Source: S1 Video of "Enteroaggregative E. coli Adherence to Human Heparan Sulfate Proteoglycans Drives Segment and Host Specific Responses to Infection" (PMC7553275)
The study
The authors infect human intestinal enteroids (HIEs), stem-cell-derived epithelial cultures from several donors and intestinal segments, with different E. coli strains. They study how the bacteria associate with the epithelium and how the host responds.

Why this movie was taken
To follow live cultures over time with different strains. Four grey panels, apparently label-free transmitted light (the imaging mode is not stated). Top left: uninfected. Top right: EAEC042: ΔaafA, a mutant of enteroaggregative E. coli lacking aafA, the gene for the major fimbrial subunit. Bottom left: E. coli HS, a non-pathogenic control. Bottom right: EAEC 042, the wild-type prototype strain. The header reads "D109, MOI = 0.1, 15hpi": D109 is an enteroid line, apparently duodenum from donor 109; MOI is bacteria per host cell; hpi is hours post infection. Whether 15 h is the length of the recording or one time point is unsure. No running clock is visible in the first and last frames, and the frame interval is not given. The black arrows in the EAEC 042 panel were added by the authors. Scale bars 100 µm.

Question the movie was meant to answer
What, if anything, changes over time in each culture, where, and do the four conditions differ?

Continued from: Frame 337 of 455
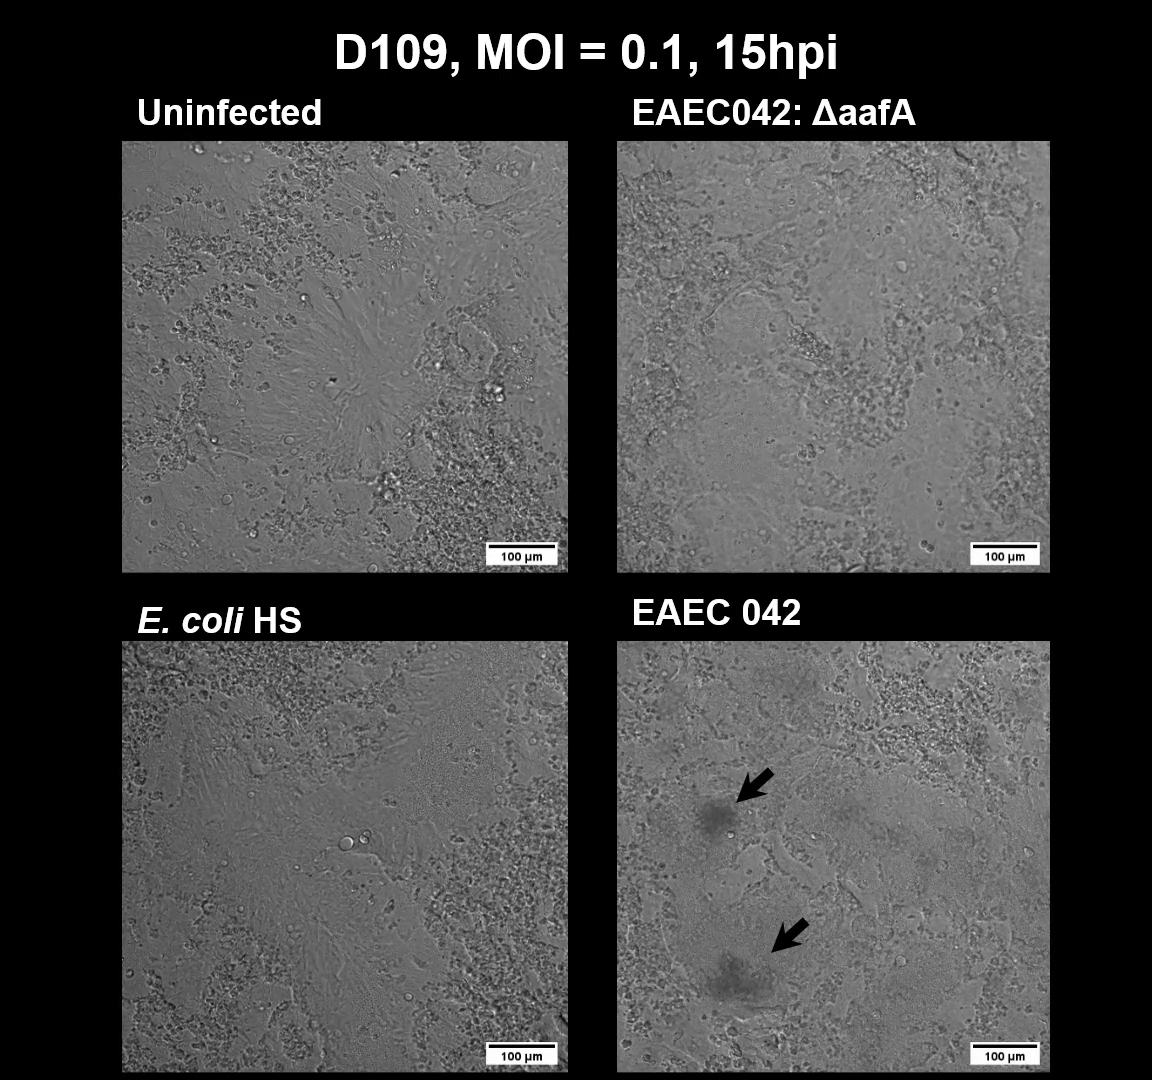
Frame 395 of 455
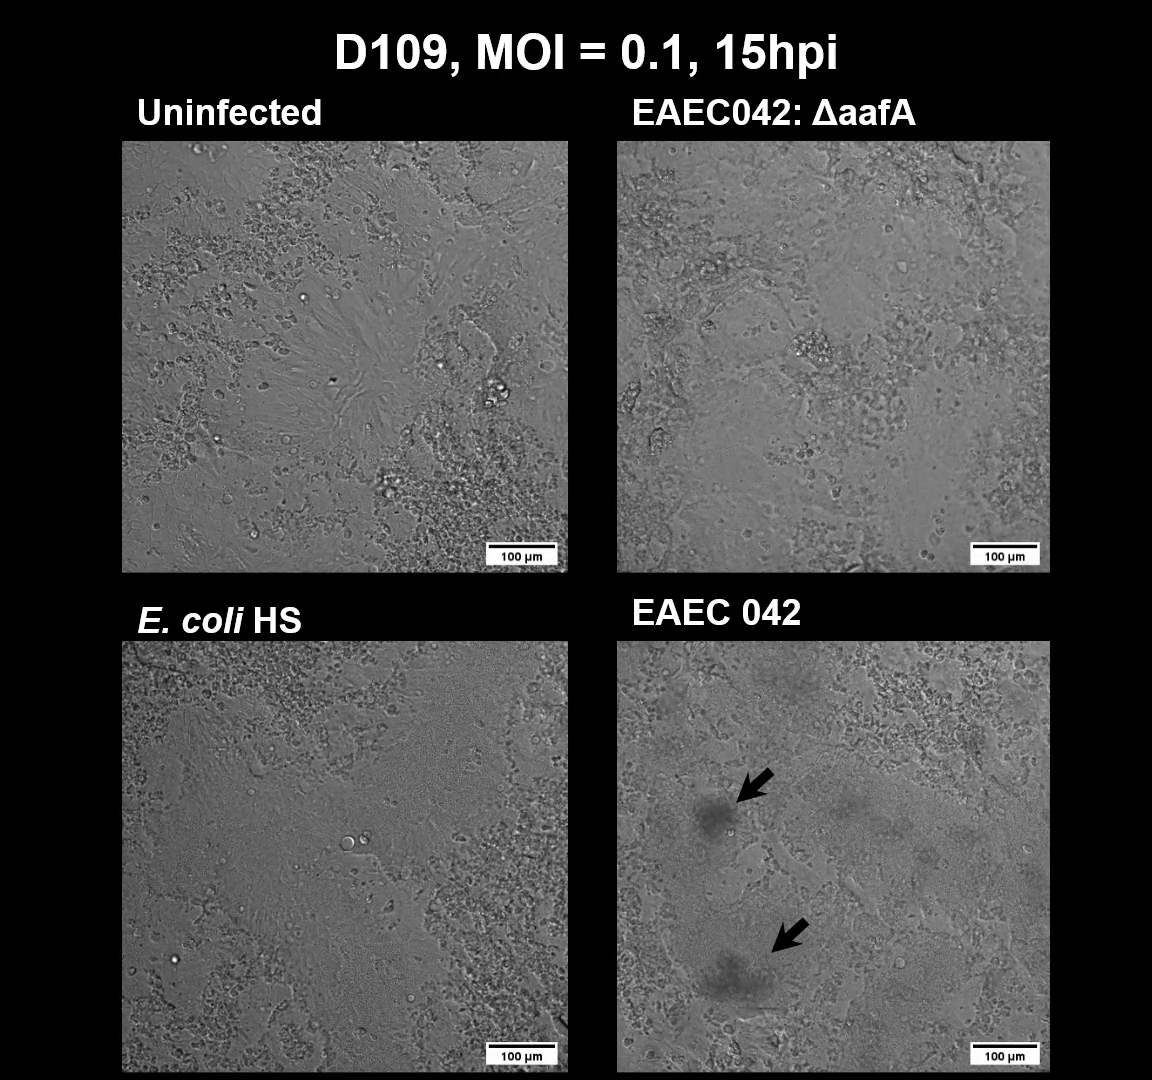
The wild-type EAEC aggregates are persisting and expanding only modestly: the upper arrowed mass reaches about 65 µm and the lower about 105 µm across. The younger patches stay in place and most keep darkening, including those at the sheet's far side, so bacteria probably continue to accumulate there. Slower widening of the older masses could reflect limited nutrients, shedding or upward growth, which would be hard to see here.

The ΔaafA culture changes more in its host layer. Part of the central granular patch draws into a compact, refractile cluster, and several more clumps condense on the opposite side of the arched smooth area, linked by strands that look stretched. The small group below the central patch gains more rounded bodies. These bodies are about 10 to 15 µm across, far larger than bacteria and similar to those in the uninfected clusters, so cell rounding, extrusion or gathering of shed cells is likelier than fimbria-independent bacterial aggregation.

In the HS culture, the stippled layer spreads from about 10% to 17% of the field and now fills a second smooth area, covering the streaks there. Still no HS aggregate forms, so this probable growth has not produced the wild-type pattern.

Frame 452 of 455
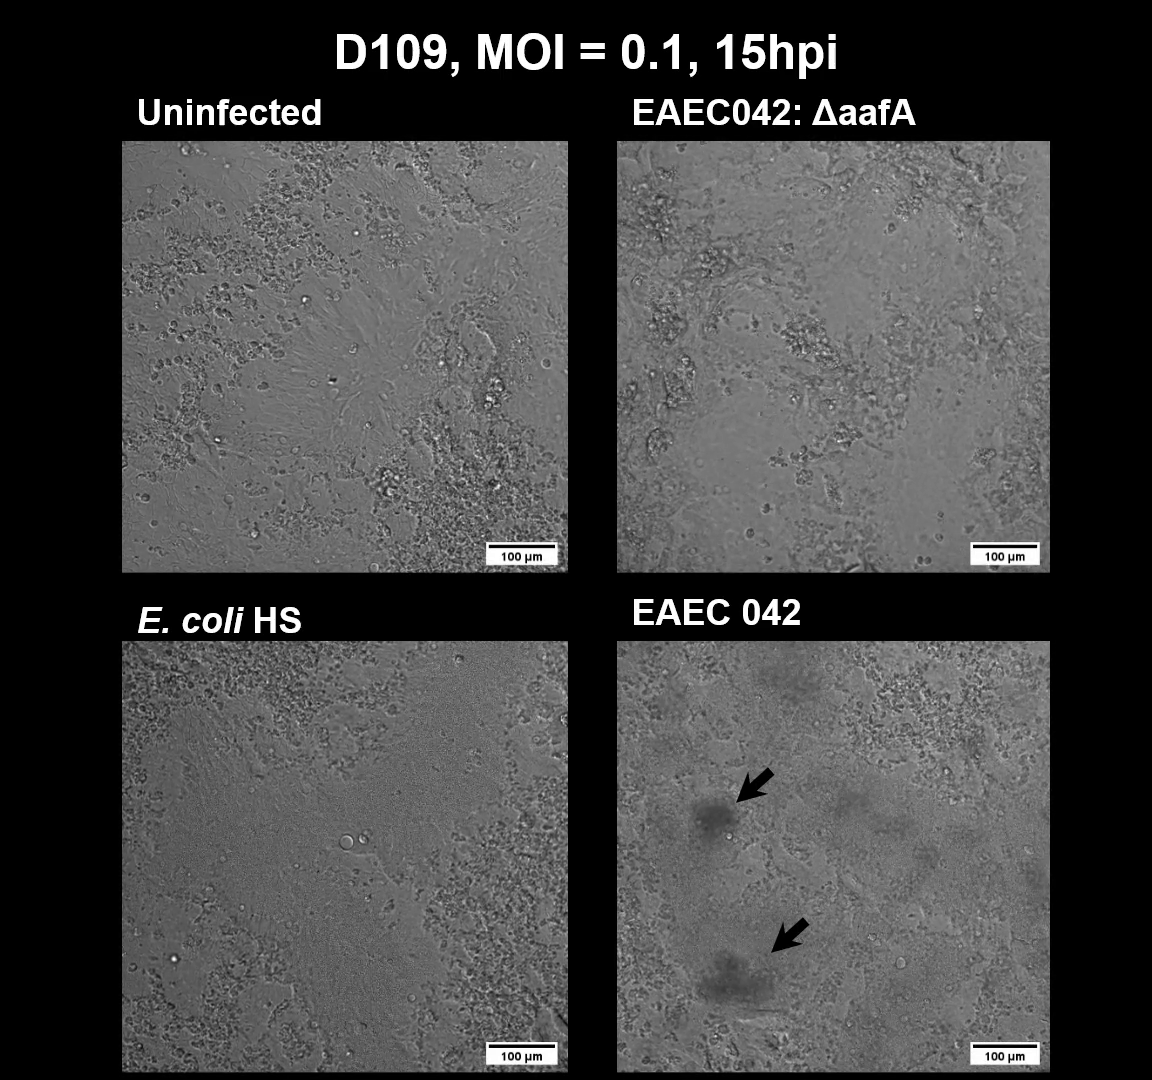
The ΔaafA culture is now the most active, and the activity looks like host-cell rearrangement rather than bacterial aggregation. The round, refractile central cluster stretches into a longer, slanting, looser strip. Clumps of rounded cells also condense along the sheet on the far side of the arch and below the central patch, bordering smoother, featureless areas. Contracting cells could be drawing the sheet into clumps and leaving thin or bare areas between, although shed cells sticking together would look similar. The uninfected clusters stay in place with little change, so rounding does not require bacteria, but nothing there clumps so widely.

The wild-type EAEC aggregates are slowing rather than stopping. Both arrowed masses stay in place and widen by only a few micrometres, while the fainter patches go on darkening and the whole field dims further. That fits firm retention with continued accumulation at the younger sites.

In the HS culture, the stippled areas join into one layer covering about a fifth of the field, compatible with dispersed growth without clumping. In these fields, dense aggregates formed only with wild-type EAEC, consistent with AAF/II-dependent clustering. The wild-type, HS and uninfected sheets look largely continuous; barrier function was not measured.

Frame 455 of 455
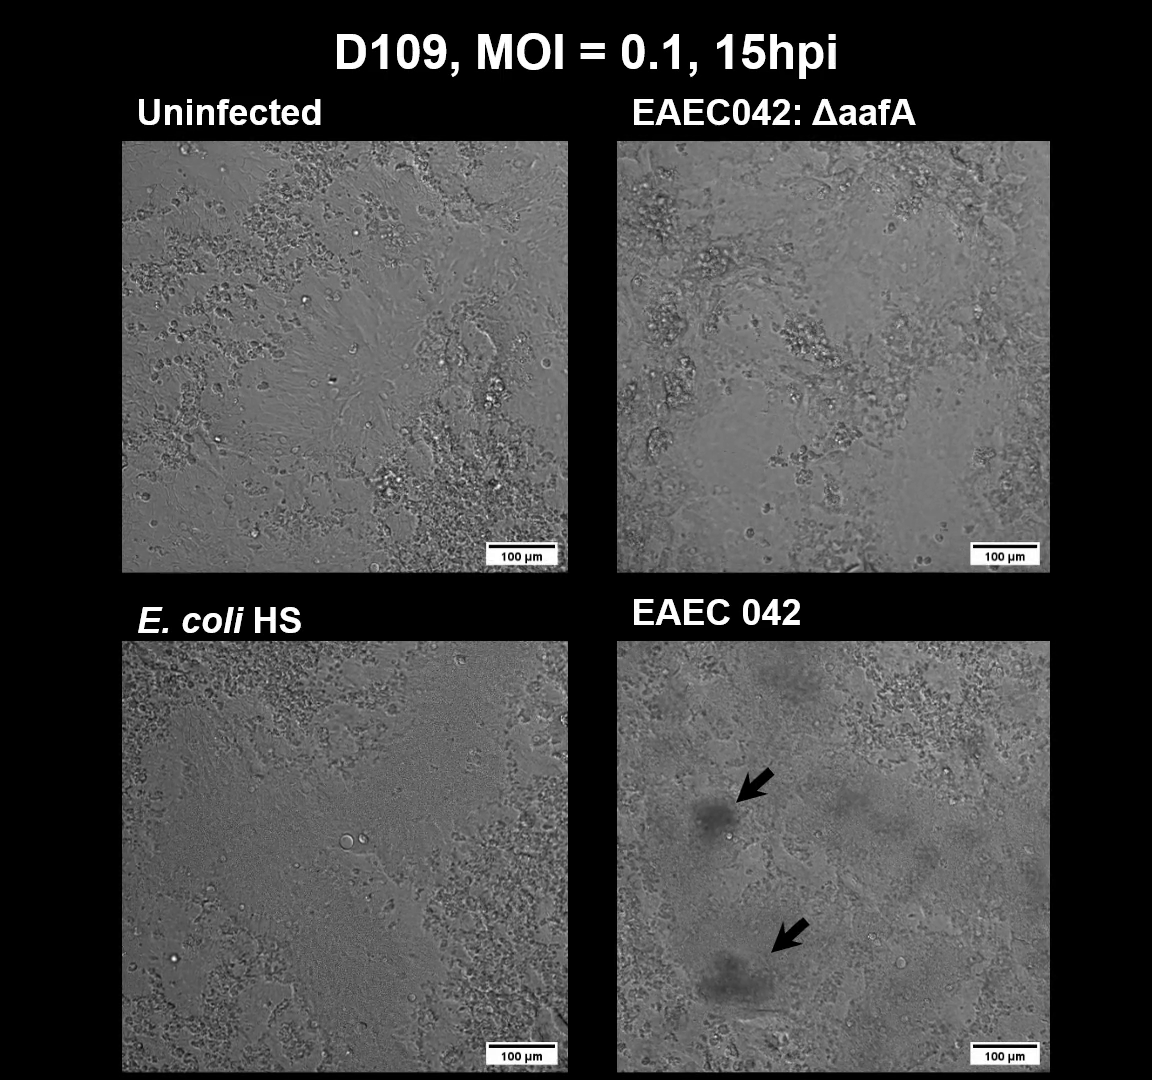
None of the four cultures visibly changes over these last three frames, so host remodelling and aggregate growth are both too slow to register over so short a step. In the wild-type EAEC culture, both arrowed aggregates and the fainter patches stay in place. That fits firm attachment, but it is too brief to test whether growth is ending. The slanting cluster and small clumps in the ΔaafA culture also hold their shape, as expected of gradual cell rearrangement rather than abrupt detachment.

The movie ends with dense patches only in the wild-type culture and a thin stippled layer in the HS one, consistent with AafA being needed for aggregation. It does not show how many mutant bacteria are present, because single bacteria are unresolved. In short infections of the same donor's cultures, loss of aafA changed clustering to diffuse attachment without lowering the total number attached (PMC5821088), so the mutant may be present here but scattered. Bacterial counts and a complemented mutant would help separate poor growth from lost clustering.

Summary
A human intestinal epithelium, grown apparently from duodenal stem cells, meets E. coli that differ in how they adhere. EAEC is known to grip this surface, and neighbouring bacteria, through AAF/II fimbriae built from AafA. All four epithelia remodel slowly, including the uninfected one, where two groups of rounded cells turn refractile (by frames 173 and 280) and persist. Wild-type EAEC first adds fine stippling (frames 100 to 173), then dense patches, probably bacterial aggregates: two emerge at fixed sites between frames 115 and 173, and fainter ones from about frame 200. Growth at fixed sites fits attached bacteria multiplying and retaining their offspring. The first two widen more slowly after frame 337 while the younger ones keep darkening. The HS culture gains a thin stippled layer that spreads over smooth areas from about frame 260 to a fifth of the field. The ΔaafA culture forms neither, but its rounded cells gather into refractile clumps from about frame 300. Each image is shown for about two frames; if the recording spans 15 h, which is unconfirmed, images are about 4 min apart and the first aggregates appear roughly 4 to 6 h in.

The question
The movie answers the question partly. All cultures change, but only wild-type EAEC builds dense, persistent patches, first beyond the arrow tips and then elsewhere on the sheet; frames 115, 173, 230, 280 and 455 show this best. HS instead spreads as a thin layer without dense masses (frames 280, 337, 452), and ΔaafA shows neither pattern but the widest clumping of probable host cells (frames 337 to 452). The uninfected culture shows slow rearrangement and a few lasting clusters of rounded cells. This is consistent with AafA-dependent aggregation. In fixed cultures, the same donor's duodenal cells carried large, multilayered balls of wild-type EAEC, and total attachment in this donor did not fall without aafA (PMC5821088), so the mutant may be scattered rather than absent. The sheet looks largely continuous except perhaps in the ΔaafA culture, where clumps border featureless areas. One field per condition, unresolved bacteria and no complemented mutant leave the cause unproven, and barrier function was not measured.

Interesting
1. Wild-type aggregates begin at two sites, and fainter ones follow, several within an area that had already become stippled (frames 115 to 310). Local thickening of a thin layer, shed bacteria seeding new sites, or slower independent founders could explain this. The order is clear; the cause is a guess. Mixing two differently labelled wild-type populations and tracking whether later patches are clonal or mixed would help.

2. Stippling in the HS and wild-type cultures is clearest over smooth areas and ends near the granular patches, whereas the ΔaafA sheet gains none yet dims by about 8% and loses sharpness, much as the wild-type does and the uninfected does not. The mutant may grow mostly above the cells and cloud the medium, or focus may have shifted. My confidence is low. Fluorescent bacteria, focal stacks and counts of attached and free bacteria would test this.

3. Rounded cells in ΔaafA gather into refractile clumps (frames 308 to 452), more widely than in the uninfected sheet. Bacterial products unrelated to fimbriae could promote cell contraction or extrusion, or this may be field variation. I am fairly sure of the clumping, but not of a strain effect. Membrane, junction and cell-death markers across replicate fields, with sterile bacterial supernatant as a comparison, would separate these.

